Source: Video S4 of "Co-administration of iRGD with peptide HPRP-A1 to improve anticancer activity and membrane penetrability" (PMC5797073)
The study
The authors give cultured A549 human non-small cell lung cancer cells the membrane-active peptide HPRP-A1, alone or together with iRGD, a tumour-homing peptide that binds integrins and neuropilin-1, and test what the combination does to the cells.

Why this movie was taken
It is one of four live recordings (8 or 16 µM HPRP-A1, each with or without iRGD). This one is 16 µM FITC-labelled HPRP-A1 given with 64 µM iRGD; the main text sometimes gives lower concentrations for the same experiment. Blue is Hoechst 33258 (nuclei); green is the FITC-labelled HPRP-A1. Single panel, living A549 monolayer, laser scanning confocal microscope. One image every 10 s for about 10 min; peptide-containing medium was added after the first two scans. The file has 60 frames (the legend says 600 images). No clock or scale bar is seen in the supplied frames, and the scale is not stated.

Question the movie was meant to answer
Does the green peptide signal associated with the cells change after addition, and if so when, where and in which cells?

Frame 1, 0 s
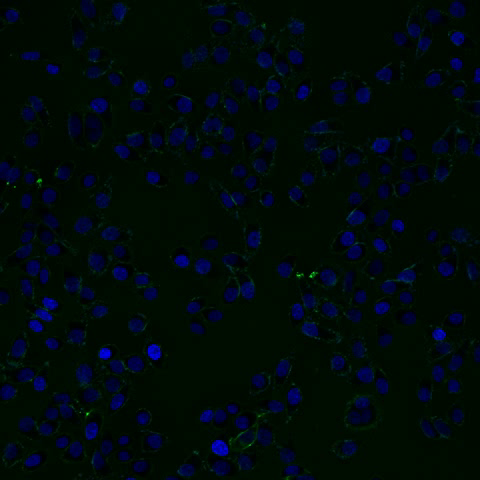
These A549 cells, a lung carcinoma line, grow as a patchy monolayer, and each cell's plasma membrane is the barrier under test. HPRP-A1 is a cationic peptide that folds into an amphipathic helix on membranes. Such helices are known to be drawn to anionic lipids and surface glycans, insert into the outer leaflet and, at sufficient density, make the bilayer leaky. iRGD binds αv integrins; after proteolytic cleavage, it exposes a motif that engages neuropilin-1 and stimulates uptake. The experiment asks whether peptide stays at the surface, is internalised in vesicles or floods the cytoplasm, and whether all cells behave alike.

At the start, nearly all cells keep the peptide out: Hoechst marks mostly smooth, oval nuclei, while their cytoplasm is darker than the FITC haze in the medium. At least one cell, in the lower part of the field, is already outlined and partly filled. Peptide has therefore probably reached the dish by this frame, although addition is stated to follow the second scan. Thin, broken FITC signal traces many cell borders, probably early surface binding, and a few bright clumps may be aggregates or debris. A few nuclei bind more Hoechst but are no smaller than the rest, so they do not look condensed; more DNA or easier dye entry could explain them.

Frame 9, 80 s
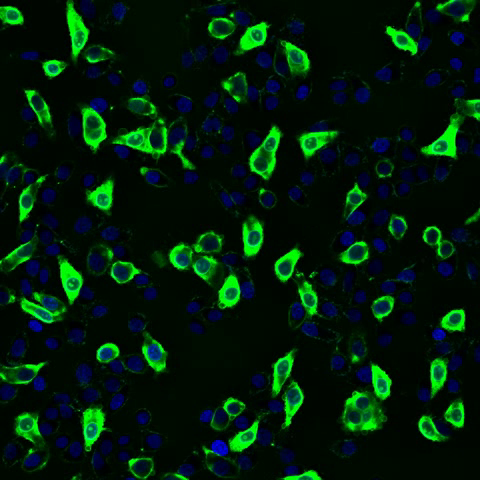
HPRP-A1 is now breaching the A549 cells one at a time. About a dozen cells brighten by 30 s, and by 80 s roughly 50 of about 220 are loaded, while immediate neighbours still exclude the peptide. In many cells FITC first strengthens along the border, often at one edge or process, then fills the cytoplasm. In the most heavily loaded cells it also outlines the nucleus and marks spots inside it, probably nucleoli, whose RNA can bind cationic peptides.

Diffuse filling within tens of seconds argues against endocytosis as the main route, and in HeLa cells ATP depletion did not reduce HPRP-A1 uptake [PMC4583266]. More likely, surface peptide reaches a density that destabilises the bilayer, after which entry speeds up. The medium's FITC haze rises until about 20-40 s, as peptide is still arriving, then falls by about a third by 80 s as cells load, which suggests that they draw peptide out of solution.

Small rounded blebs on some loaded cells fit membrane or cortex damage, but do not prove death. Differences in surface charge, lipid composition or membrane repair could explain the staggered entry. The Hoechst-bright nuclei seen earlier do not predict it, since some of those cells load and others stay dark. iRGD's contribution cannot be separated here.

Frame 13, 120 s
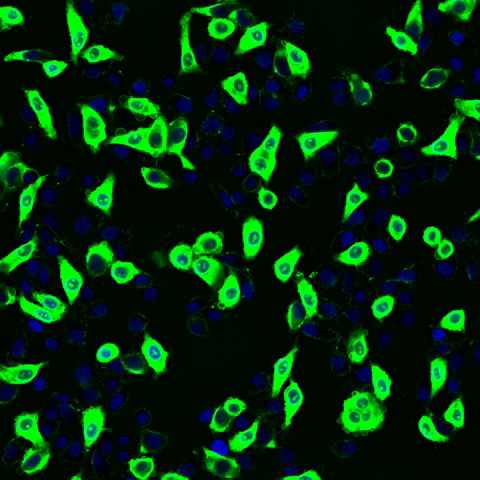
A549 cells keep failing individually, and peptide now moves deeper into those already breached. New cells load beside neighbours that stay dark: one elongated cell near the top goes from almost unlabelled at 80 s to filled, with bright spots in its nucleus, by 120 s. Entry often starts locally. One cell fills from its process toward the cell body over about 40 s, and a spindle-shaped cell from one tip and then along one edge, as expected if the membrane first gives way at one patch and peptide spreads inward, binding as it goes.

The nucleus generally lags the cytoplasm. HPRP-A1 is small enough to pass nuclear pores, so binding to cytoplasmic membranes and RNA probably delays it. Rounded blebs enlarge or appear on several loaded cells, with thin labelled rims and dim interiors. This suggests membrane lifting off the cortex as water enters, though lysis is not shown. Many cells still exclude peptide, so bulk exposure alone does not set the timing.

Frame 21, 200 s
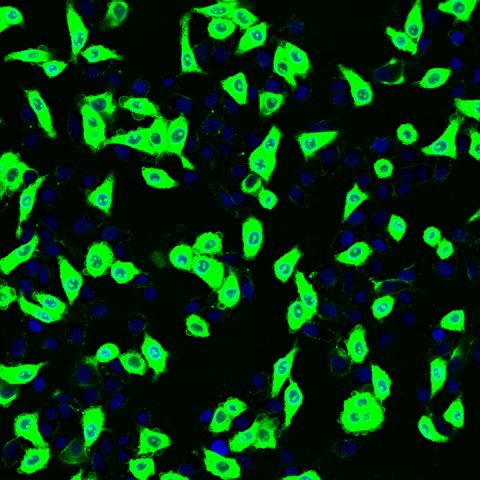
The A549 cells continue to give way one by one, but less often: the loaded share rises from about a third to 40%, less in 80 s than in the previous 40 s. One isolated cell below the central cluster shows the sequence clearly. It carries only a faint rim of HPRP-A1 until 130 s, strengthens along one side by 150 s, and fills its cytoplasm by about 170 s. Blebs surround it by 190 s, while spots emerge in its nucleus. Bleb growth after the breach fits damage to the cortex, perhaps driven by calcium and water influx, rather than blebs being the entry route.

A second dye now changes too. Nuclei of cells loaded early take on about half as much Hoechst signal again as at the start, while nuclei of excluding cells do not change. Leftover Hoechst probably enters through the damaged membrane, although altered chromatin could also raise its signal. Saturated cytoplasm shows almost none of this signal, so it is not FITC leaking into the Hoechst channel.

In the central cluster, a large cell's dim end fills between 120 and 160 s. Free diffusion of so small a peptide should take seconds, so binding inside the cell probably slows its spread. One upper-right cell gains border signal but still has a dark interior. Many cells touching loaded ones also stay dark, so peptide is not simply passing between neighbours.

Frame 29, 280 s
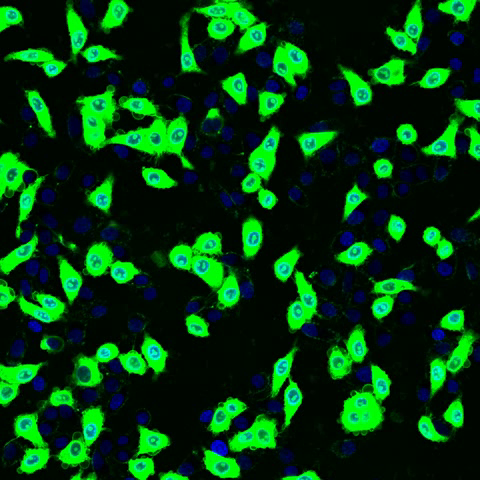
The A549 cells that were already weakening now give way, while few untouched cells start to load. Most cells filling with HPRP-A1 in this interval carried rim or partial signal at 200 s. The upper-right cell, whose border was labelled by 150 s, fills inward from two bright corners between about 210 and 250 s, and its nucleus shows spots by 260-270 s. Border labelling can therefore precede the filling of a cell by about a minute, which fits a slow build-up to a threshold, with entry first at weak patches.

The nuclear lag repeats: in one cell at lower right, peptide occupies much of the cytoplasm by 230 s around a still-dark nucleus, and a nuclear spot, probably a nucleolus, appears by about 250-270 s. The cell at the right edge fills from one end and already puts out blebs by 230-240 s, before filling is complete, so blebbing starts during the breach rather than only after it.

Fresh entry continues, as in a cell above centre that gains a rim around 240 s and then loads from its upper end. Many cells still exclude peptide. They may have tougher membranes, or loaded neighbours may be acting as sinks: the haze in the medium is now about half its early peak, which makes depletion plausible without proving it.

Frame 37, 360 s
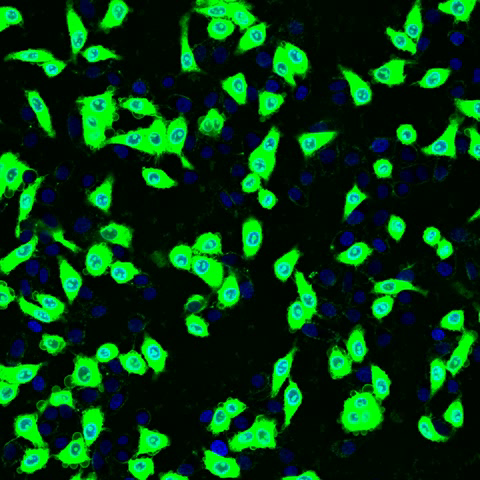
Entry of HPRP-A1 is now slowing to a trickle across the A549 population, with only a handful of cells filling, mostly ones that already carried border or partial signal. One at left, faintly rimmed at 280 s, brightens along its upper edge by 310 s, loads from that side at 320-330 s and is mostly filled by 350 s. The cell above centre, loaded only at its upper end at 280 s, stays partial for about a minute before filling by 360 s, with a large bleb. A breach can therefore stay confined for some time, perhaps through binding near the entry site or partial membrane repair.

Nuclear entry also completes late: two lower-left cells with labelled cytoplasm around dark nuclei gain nuclear signal over 30-80 s. Blebs stay dim inside beside saturated cytoplasm, consistent with most intracellular peptide being bound rather than free. Many neighbours remain dark, so resistance or peptide depletion both remain possible.

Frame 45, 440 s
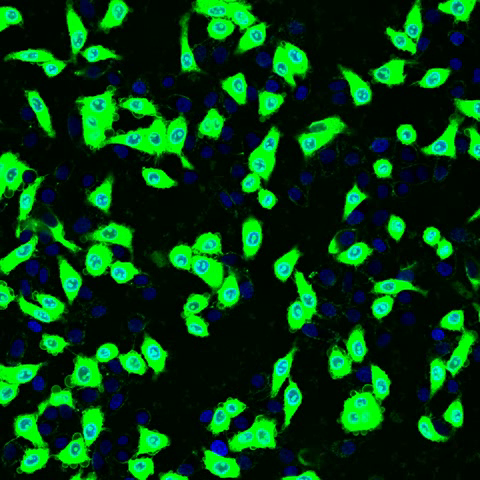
HPRP-A1 is still breaching an occasional A549 cell, but most unlabelled cells hold out. The clearest new failure is an elongated cell pressed against a loaded triangular neighbour, right of the upper centre. It stays mostly dark until peptide appears at its far end at about 400 s, then fills around a still-dark nucleus by 430-440 s. Because entry starts at that end rather than along the shared border, its own membrane probably gave way there, with no sign of peptide crossing from the neighbour.

Not every local entry spreads this fast. Farther down on the right, a cell with a bright edge spot at 360 s builds a patch by about 400 s that remains confined to one side at 440 s, perhaps because the leak is small, is being repaired or is limited by binding. The partly loaded cell below the central cluster fills by about 390 s, and its nucleus gains signal afterwards. Cells loaded earlier keep their peptide, and a few others gain only rim signal.

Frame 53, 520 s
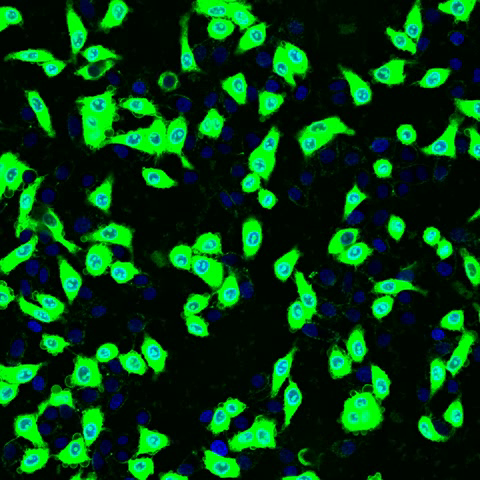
The late A549 breaches follow the same sequence as the early ones, but with only a few cells at a time. The cell with a one-sided patch at 440 s, beside a loaded neighbour on the right, was not stably confined: HPRP-A1 spreads around its dark nucleus through 450-490 s, then nuclear signal rises by 510-520 s. Any repair was therefore insufficient, and a small leak plus binding explains the delay better. The rimmed cell at the right edge fills faster, mostly by 480 s, and its nucleus follows. The elongated cell loaded by 440 s also gains nuclear signal.

At upper left, a faintly labelled cell loads from one pointed end from about 470 s; by 520 s peptide surrounds its still-dark nucleus, but the cytoplasm is not yet full. A small round cell to its right, almost unlabelled at 440 s, gains a peripheral ring from about 480 s. Enough free peptide evidently remains to load new cells, so depletion cannot be complete, though it may contribute. Many neighbours still exclude peptide, which keeps differences in membrane resistance plausible.

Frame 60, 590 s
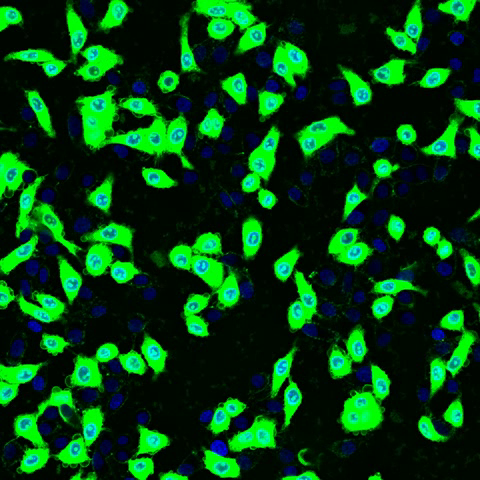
The last breaches run to completion while few new ones start, so HPRP-A1 leaves the A549 cells split into loaded and excluding groups, with close to half of them loaded. In the upper-left cell, the cytoplasm fills and peptide enters the nucleus by about 530-540 s, where a spot, probably a nucleolus, soon stands out. The small round cell's ring thickens, with small blebs, and its nucleus gains signal only near the end; the ring is therefore better read as thin cytoplasm around a large nucleus than as surface label. The partly loaded cell at left also fills further, its nucleus rising with it.

At lower left, a previously dark cell beside a loaded one gains a rim from about 540 s and weak, partial filling by 590 s, so entry has not stopped. Hoechst signal in loaded nuclei now averages about twice its starting value and is flat in excluding ones, which suggests that their membranes have become leaky to a second small molecule. Overall, uptake rises within tens of seconds, then slows sharply, and is strikingly uneven. Resistance and partial depletion could both contribute. Blebbing, retained peptide and the Hoechst gain indicate membrane damage, but neither death nor iRGD's effect can be judged from this recording alone.

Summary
HPRP-A1, a cationic amphipathic peptide, probably accumulates on each A549 cell's plasma membrane until the bilayer leaks. At 0 s nearly all cells exclude it, with haze in the medium and thin, broken border label, but at least one is already partly filled. About a dozen cells brighten by 30 s; the loaded share is roughly a fifth at 80 s, a third at 120 s, 40% at 200 s and just under half at 590 s. Entry often begins at one edge or process, spreads through the cytoplasm over tens of seconds, then reaches the nucleus, typically 10-30 s later, where bright spots are probably nucleoli. Blebs appear during or after filling. Hoechst signal in loaded nuclei also climbs, to about twice its start, while excluding nuclei do not change. Most cells filling after 200 s already carried rim or partial signal, and single cells kept failing to the end. Loaded cells keep their peptide, probably bound. Lysis and death were not shown; in HeLa cells, HPRP-A1 uptake is ATP-independent and accompanied by enzyme leakage [PMC4583266].

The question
Yes: cell-associated HPRP-A1 rises strongly, mostly between 30 and 120 s, then ever more slowly to 590 s. It moves from border to cytoplasm to nucleus, in a scattered subset of cells; loaded cells are not clustered, so contact with one does not ensure entry. The exact delay after addition is uncertain because peptide seems to be present at 0 s, and saturation prevents measurement of late accumulation. iRGD is not required: in the matched recording without it, cells load in a similar patchy way, reaching about 22% at 120 s and 42% at the end. Loading is faster here, but medium signal also starts higher and peaks earlier here, and each condition is one field, so iRGD's effect remains open. Dose matters more clearly: at 8 µM, with or without iRGD, almost no cells load before 200 s.

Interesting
First, neighbouring cells behave almost all-or-none, and about half still exclude peptide at 590 s. I am confident of the split, not its cause. Haze in the medium rises until 20-40 s, then falls to about half its peak by 200 s while unloaded cells do not dim, which fits depletion by loaded cells. In E. coli, cells that absorb and retain the peptide LL37 spare others this way [PMC6298785]. Yet cells still load late, so membrane resistance may matter too. Replenishing peptide under flow, varying cell density and measuring surface charge would separate these.

Second, the Hoechst gain is confined to loaded cells and trails the peptide by a minute or more. It probably reports residual dye entering through the leak, which would mean general permeability rather than peptide translocation alone; altered chromatin is the alternative. Washing out Hoechst, or adding propidium iodide, would test it.

Third, entry can start at one end and remain partial for a minute or more before filling, as in the cell above centre (280-360 s), and nuclear signal then concentrates in spots. A local leak opposed by repair or slowed by binding is likely; calcium imaging, an ESCRT-III reporter and calcium removal could test it. Nucleolar RNA binding is unproven; a nucleolar marker, RNase treatment of permeabilised cells and a FITC-only control would help.

